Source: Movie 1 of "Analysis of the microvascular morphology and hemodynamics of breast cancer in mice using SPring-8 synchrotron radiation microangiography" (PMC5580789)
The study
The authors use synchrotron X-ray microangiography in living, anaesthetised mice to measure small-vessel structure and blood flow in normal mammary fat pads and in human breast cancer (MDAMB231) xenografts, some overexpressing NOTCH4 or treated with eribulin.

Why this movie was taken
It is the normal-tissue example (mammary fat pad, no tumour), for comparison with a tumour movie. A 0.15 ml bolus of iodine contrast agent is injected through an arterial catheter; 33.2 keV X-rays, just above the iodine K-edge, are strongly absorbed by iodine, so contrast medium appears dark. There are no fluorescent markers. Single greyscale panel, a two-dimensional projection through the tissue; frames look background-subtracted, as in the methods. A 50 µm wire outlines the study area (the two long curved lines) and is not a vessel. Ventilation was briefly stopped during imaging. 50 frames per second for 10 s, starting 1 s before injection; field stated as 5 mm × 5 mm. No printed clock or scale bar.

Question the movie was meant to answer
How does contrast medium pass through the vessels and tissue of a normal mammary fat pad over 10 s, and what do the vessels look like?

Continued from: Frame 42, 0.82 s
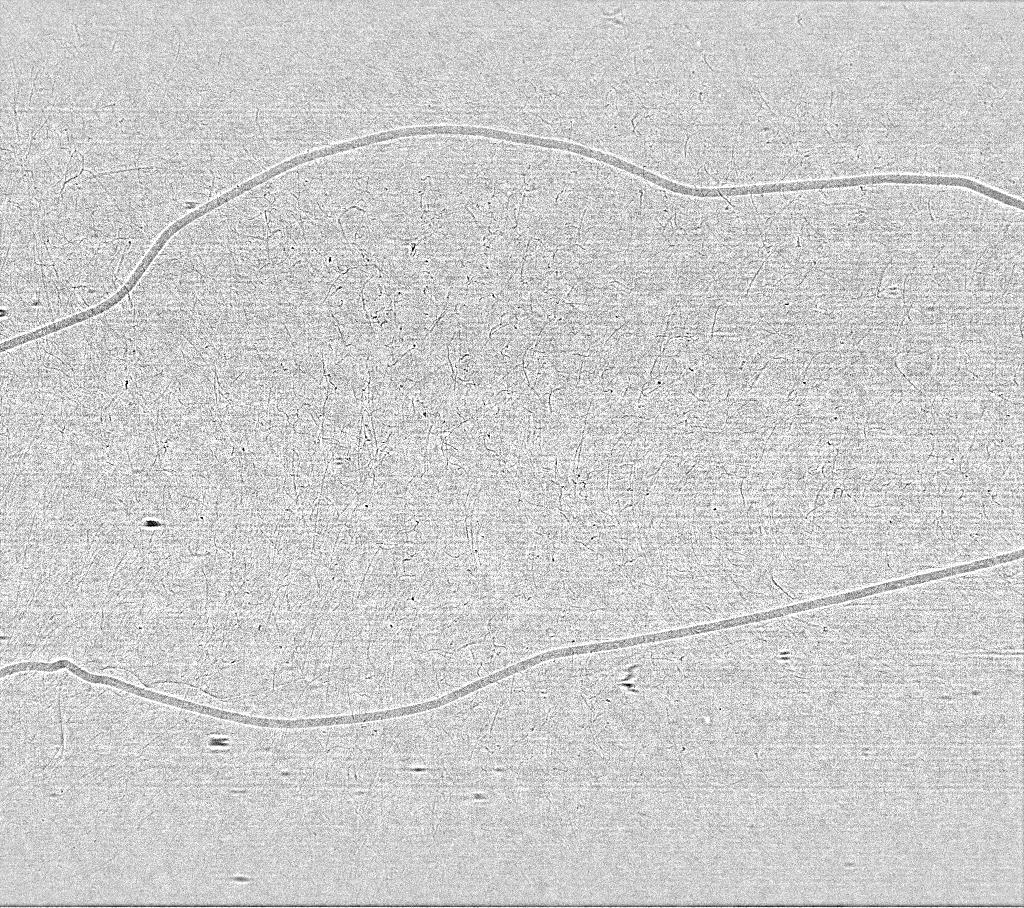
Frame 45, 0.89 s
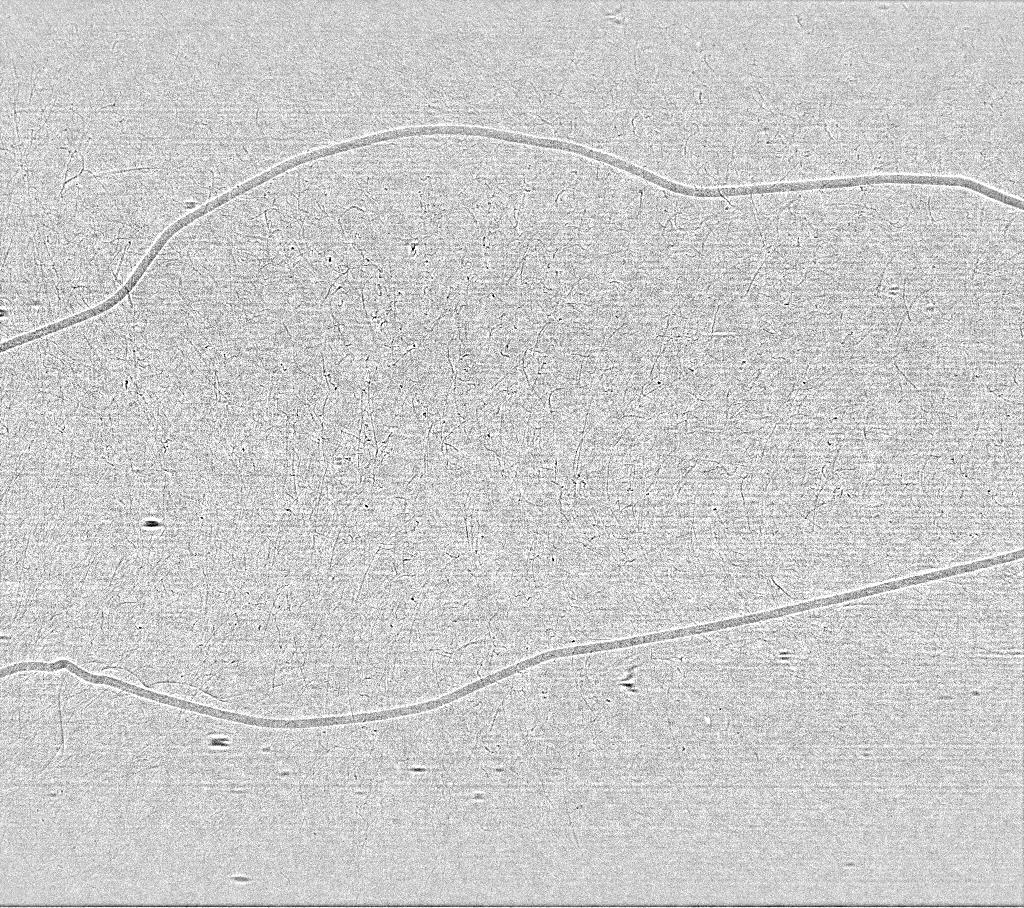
The fat pad is still in its iodine-free baseline, about 0.1 s before injection, and shows no lasting change over these 70 ms. No vessel darkens or extends. A crooked thread deep in the pad, above the lower wire, is crisper at 0.85 s and fainter again by 0.89 s on the same path. A fluid front would move onward or leave the path darker, so this is not filling.

Most of the exchange bed may stay hidden even once iodine arrives. Mouse capillaries are typically only about 5 µm wide, a tenth of the wire's width, and each holds too little plasma to absorb much X-ray. Feeding arteries and larger arterioles should therefore show as discrete branches, whereas capillaries around the adipocytes would more likely add a faint, diffuse darkening. A lack of visible capillaries later would not by itself mean that the adipocytes are unperfused.

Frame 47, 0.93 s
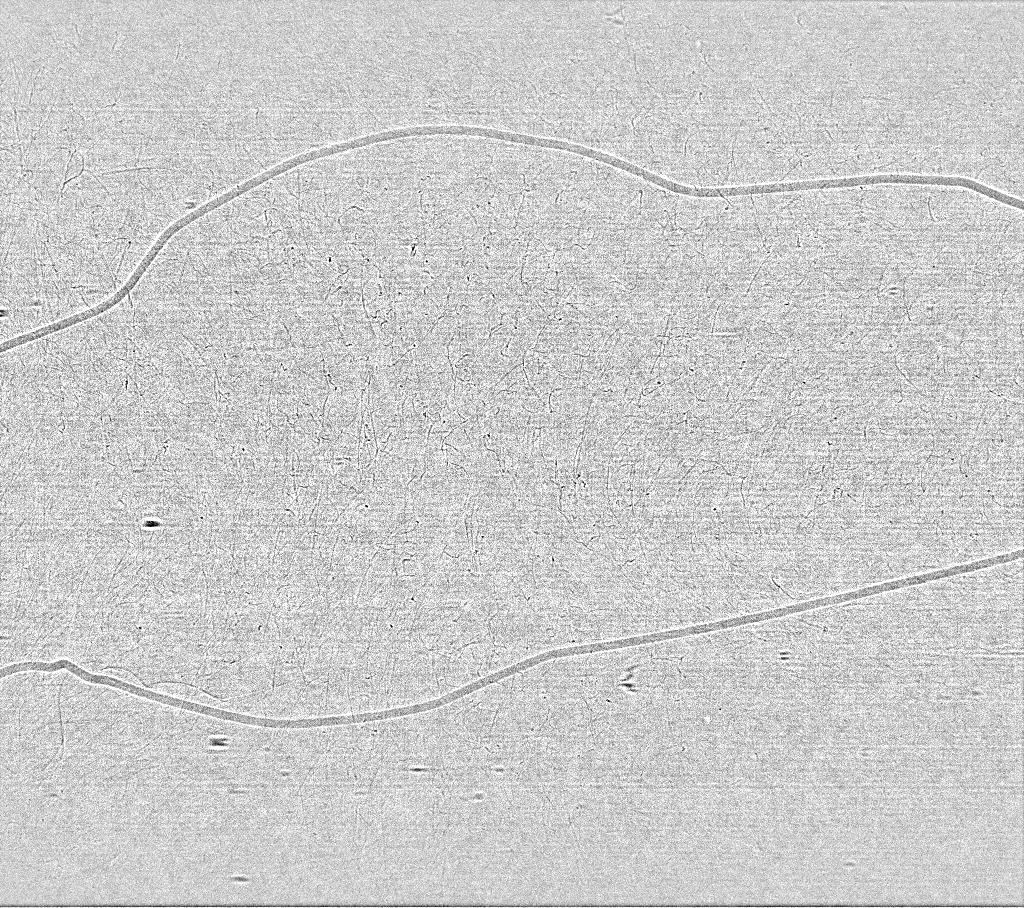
The fat pad is still in its iodine-free baseline, less than 0.1 s before injection, and did not visibly change over these 40 ms. No vessel darkens or lengthens. The oblique threads below the upper wire hold their paths and vary only within the usual flicker. Such threads are much denser between the wires than in most of the area outside them, which supports reading many as structure within the pad, such as septa or small-vessel walls, rather than detector noise.

This is nearly the last view of the pad's undisturbed circulation. A mouse typically holds about 1.5 to 2 ml of blood, so a 0.15 ml bolus is close to a tenth of that volume. Many iodinated agents are also more viscous than plasma, and often hyperosmotic, so they can draw water from red cells and endothelium and relax arterioles. Later filling may therefore partly reflect the vessels' response to the bolus, as well as their resting flow.

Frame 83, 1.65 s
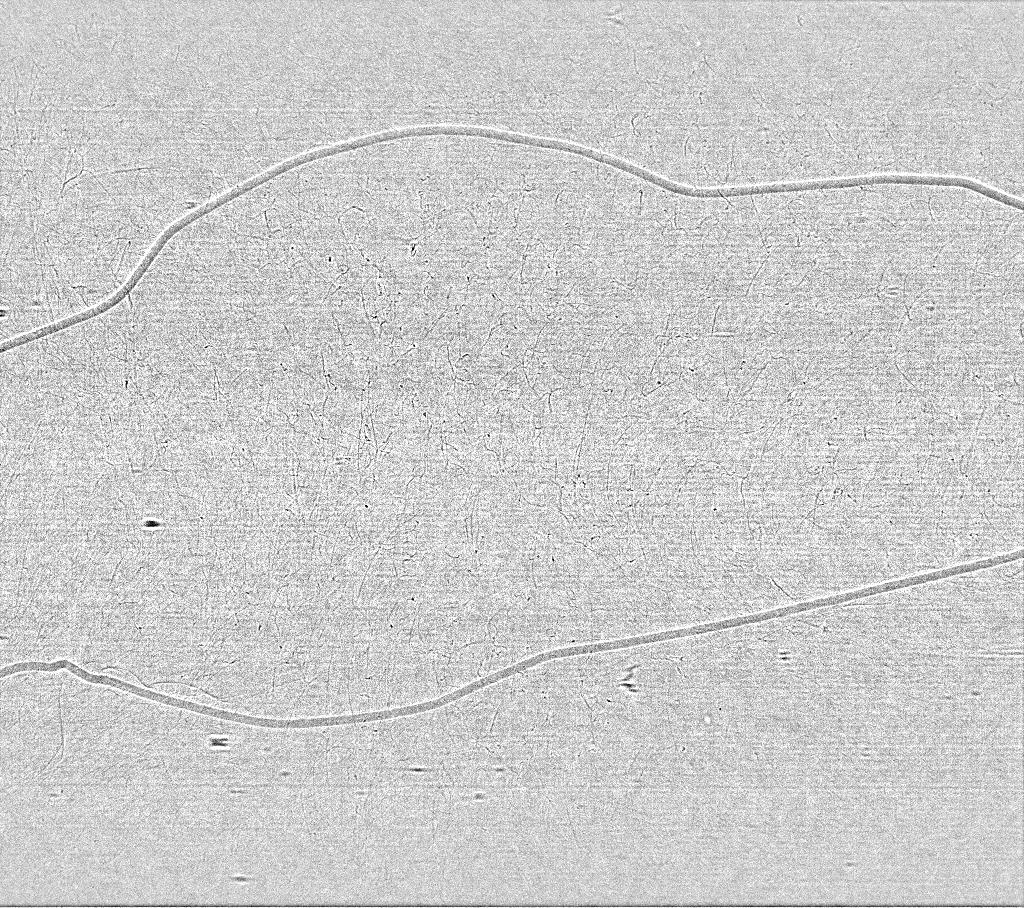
The fat pad has passed the nominal injection time by about 0.65 s, yet its vessels show no clear iodine. No continuous branch darkens between the wires, and the paired threads above the lower wire keep their paths without their interior darkening. Iodine is probably still in the catheter or upstream arteries, or too dilute to register. This lag cannot yet be called poor perfusion, because the catheter transit and exact injection start are unknown.

The pad's upper margin shifts slightly. The small pulses every 0.2 s continue, but from about 1.45 s the upper wire also gains a lasting darker lower edge and paler upper edge, which builds through 1.65 s while the lower wire changes less. Because the wire rests with the tissue, this is probably a small uneven movement, perhaps from injection pressure reaching the arteries before iodine does, from slow relaxation during the breathing pause or from slight body movement. New lines along old tissue edges therefore now need more caution before being read as filling.

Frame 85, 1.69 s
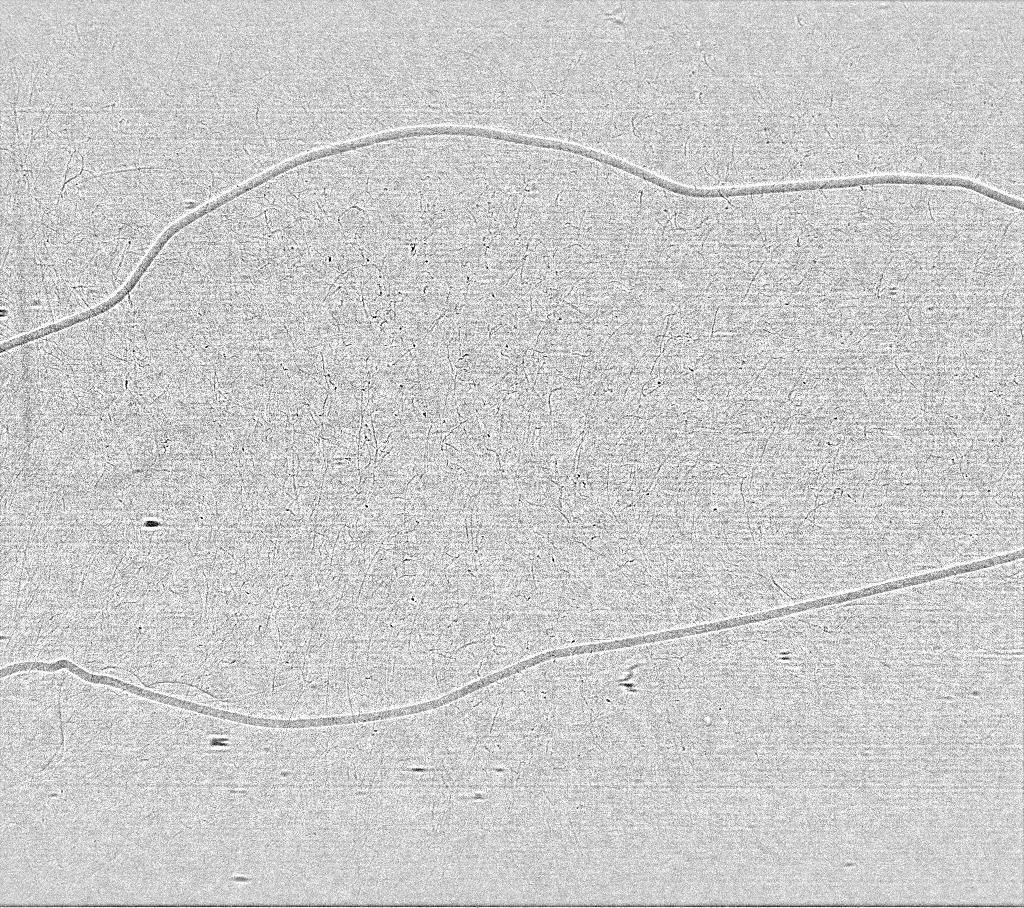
Iodinated blood is now reaching the fat pad. At 1.69 s a faint, soft-edged dark band, about as wide as the 50 µm wire, crosses the upper wire at one end of the pad and runs into the tissue. A weaker oblique smear nearby may be a branch or part of its continuation. The band follows no earlier thread and is darkened across its width, as a filled lumen would be, so slight tissue movement explains it poorly, though it must persist to be certain.

Its early arrival and width suggest a feeding artery. Averaged along its length, the band is already slightly darker at 1.67 s, whereas the smear, about 2 mm farther along, first rises above noise at 1.69 s. Blood therefore probably enters from beyond the upper wire and runs inward at several tens of millimetres per second, perhaps helped by injection pressure. With so few frames, iodine rising past the detection limit along the path could exaggerate that speed. The rest of the pad, including the paired threads, remains unfilled, consistent with the bolus not yet having spread into smaller branches.

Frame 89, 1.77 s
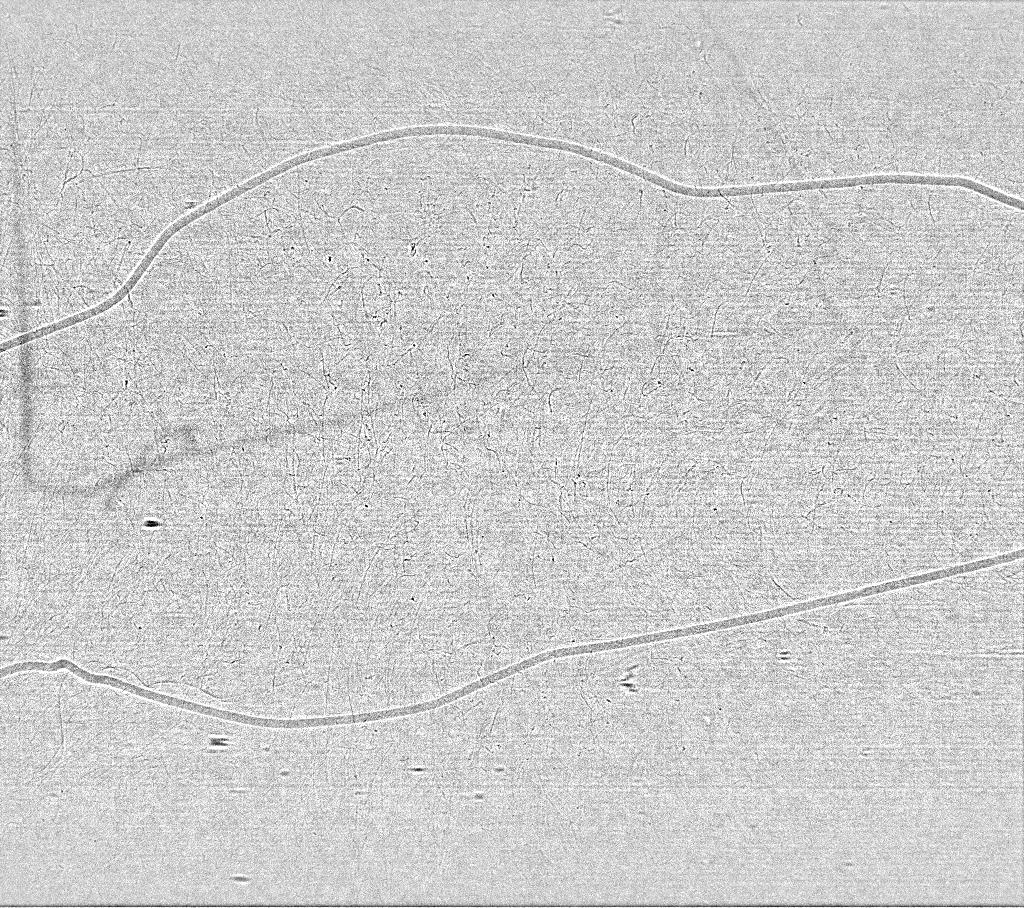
Arterial filling of the fat pad is now clear. Iodinated blood persists and darkens in the feeding vessel, confirming the earlier tentative reading. The oblique smear was its continuation: the vessel turns sharply within the pad, then sends a narrower branch toward the interior. That branch's visible tip lengthens by about 1.5 mm between 1.71 and 1.77 s, so blood runs inward at roughly 20 to 30 mm/s. Rising iodine concentration and injection pressure could both inflate this estimate.

Near the bend, a second vessel with a blunt end and a hooked tip crosses this artery and fills at almost the same moment. It could be a looped branch, slack that lets an artery follow deformable fat, or a separate vessel that merely overlaps in projection.

From 1.75 s another, fainter vessel appears beyond the upper wire and by 1.77 s seems to continue into the far side of the pad. It is probably another arterial inlet, since venous return this soon is unlikely. Little diffuse darkening accompanies these branches, so capillary filling is not yet detectable.

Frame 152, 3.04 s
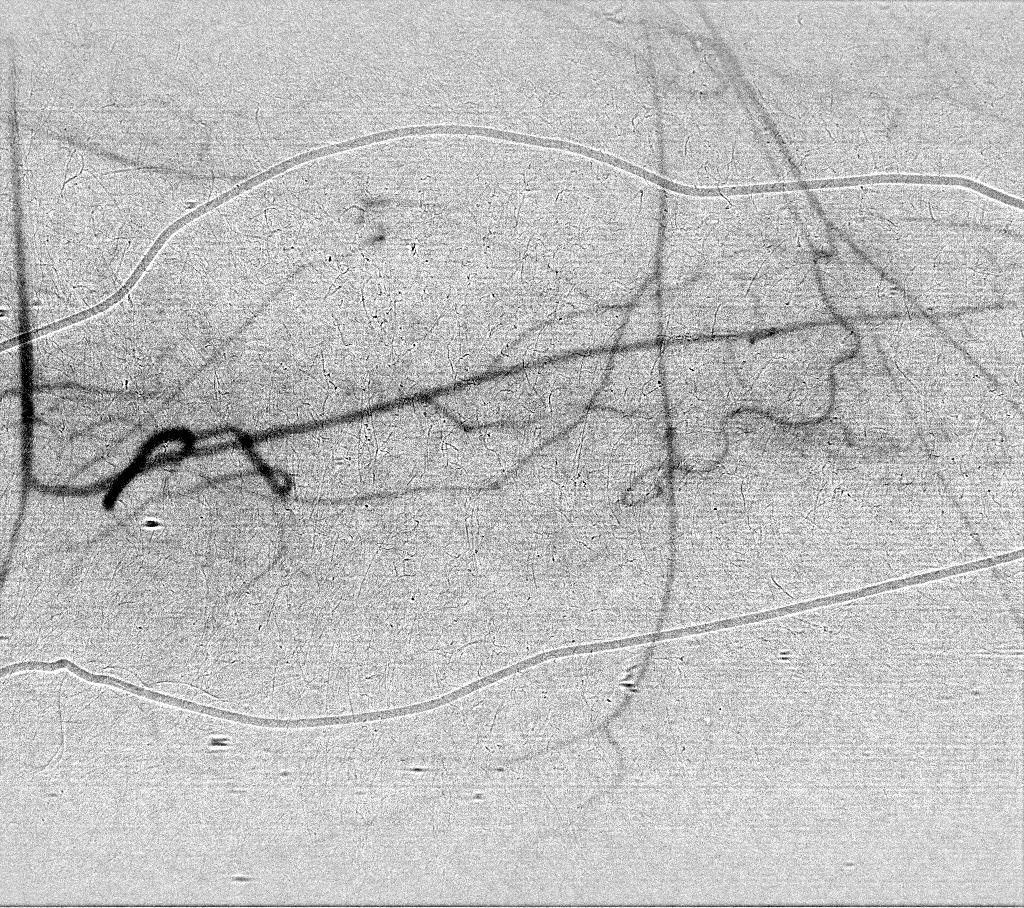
The pad's arteries have filled, and iodinated blood is now probably entering its exchange bed. The front has run along the main artery across most of the pad by about 1.85 s, the second inlet feeds a tortuous branch, and a third artery crosses the pad beyond the lower wire. A patchy, diffuse darkening begins near 2.0 s, fine side branches emerge from about 2.2 s, and both build through 3.04 s, strongest near the first feeding artery and around the tortuous branch. Capillaries and small arterioles too narrow to resolve best explain so prompt a haze. Small iodinated molecules can also pass continuous endothelium (PMC5101864), so some early escape into the interstitium cannot be excluded. The patchiness suggests unequal vascular density or arrival time.

The hooked vessel fills from its blunt end: that limb darkens with the main artery, but its far limb, which ends in a tight coil, follows only from about 2.05 s. It becomes about twice as dark as the first feeding artery, so the blunt end is probably an inlet of its own, rising along the beam. The coil may be slack for deformable fat. A faint oblique vessel below it appears from about 2.8 s and could be a late branch or an early venule; no wide venous drainage is evident yet.

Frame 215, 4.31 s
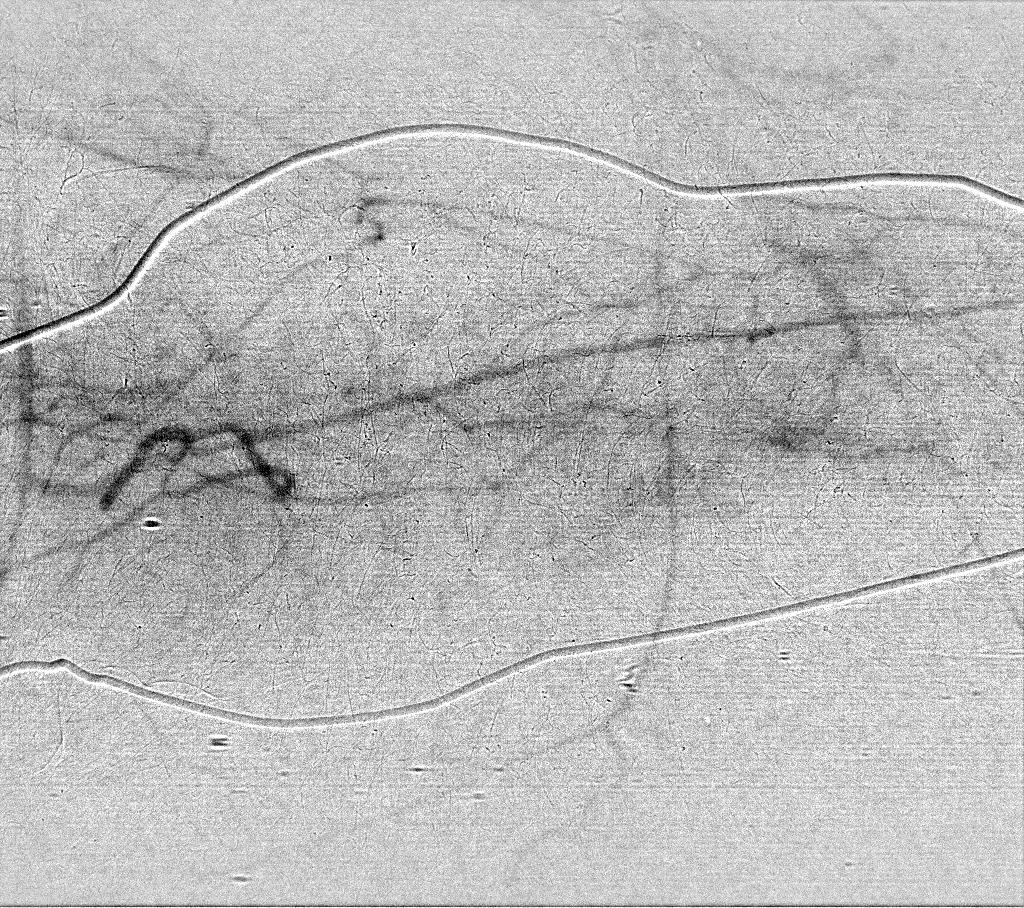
The fat pad is passing from arterial filling through its capillary phase, and its earliest venous drainage is starting. Iodine-free blood replaces the bolus from the supply side: the first feeding artery and the second inlet pale from about 3.1 s and have lost half their contrast by about 4.0 and 3.7 s, whereas the main artery inside the pad, the crossing artery and the coil hold iodine longer. The first artery pales unevenly, with small fluctuations about five times a second, as expected if each heartbeat delivers another portion of clear blood.

Diffuse darkening spreads and deepens around the fine branches near the first artery, while around the tortuous branch it peaks near 4.0 s. Iodine is reaching small vessels while their feeders empty; leakage remains possible until this blush is seen to clear. As the tortuous artery fades, a wider, softer-edged channel takes its place along the same course, and by 4.31 s it is faintly continued beyond the upper wire. It is probably the companion vein. The oblique vessel below the coil strengthens mainly from 3.0 to 3.6 s and is another candidate draining venule, though its flow direction is unresolved.

Near 4.2 s the arteries jump by about 15 to 20 µm and return, and the wire's edges sharpen with them. The tissue itself moved, perhaps with a breathing effort, but a brief displacement cannot explain the broad exchange of contrast.

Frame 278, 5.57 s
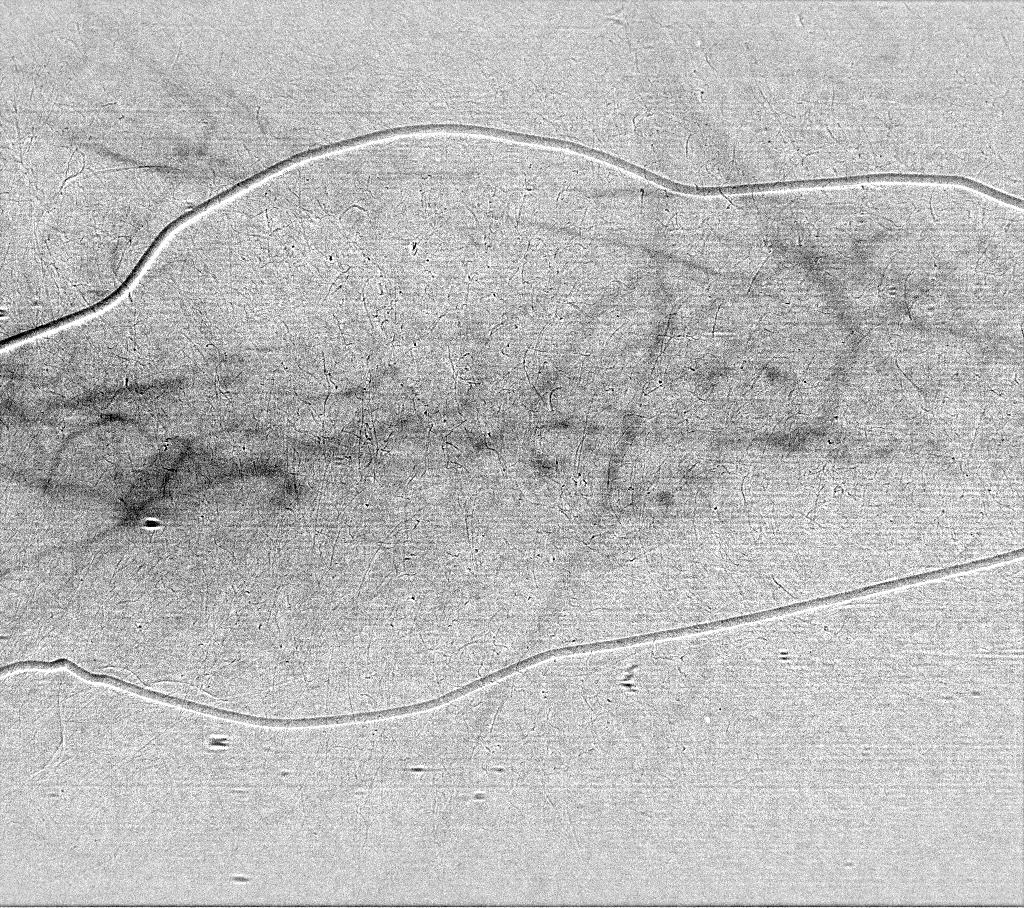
The fat pad is moving from its capillary phase into venous drainage, as iodine leaves the arteries and collects in broader, softer-edged channels. The main artery fades through 4.73 s and is almost lost by 5.15 s. The coil clears in the order in which it filled, from its blunt limb (by 4.95 s) toward its far bend, which supports inflow at the blunt end and argues against very sluggish flow.

Meanwhile the wide channel beyond the upper wire strengthens, peaks near 5.3 s and lines up with the curved vessel that replaced the tortuous artery, so the two probably form one vein. Another channel emerges obliquely across the lower wire, reaching half its contrast near 5.0 s. Near the coil, a broad segment darkens beside the former arterial limb and joins the oblique candidate venule. Their late filling and width favour veins. Drainage thus follows arterial arrival by about 2 to 2.5 s in the fastest bed and more than 3 s in the others.

The blush has paled by about a third around the former tortuous branch but is still close to its peak near the first artery. This clearing favours iodine passing through small vessels there; patches that remain are probably venules or slower capillary beds, with some escaped agent not excluded.

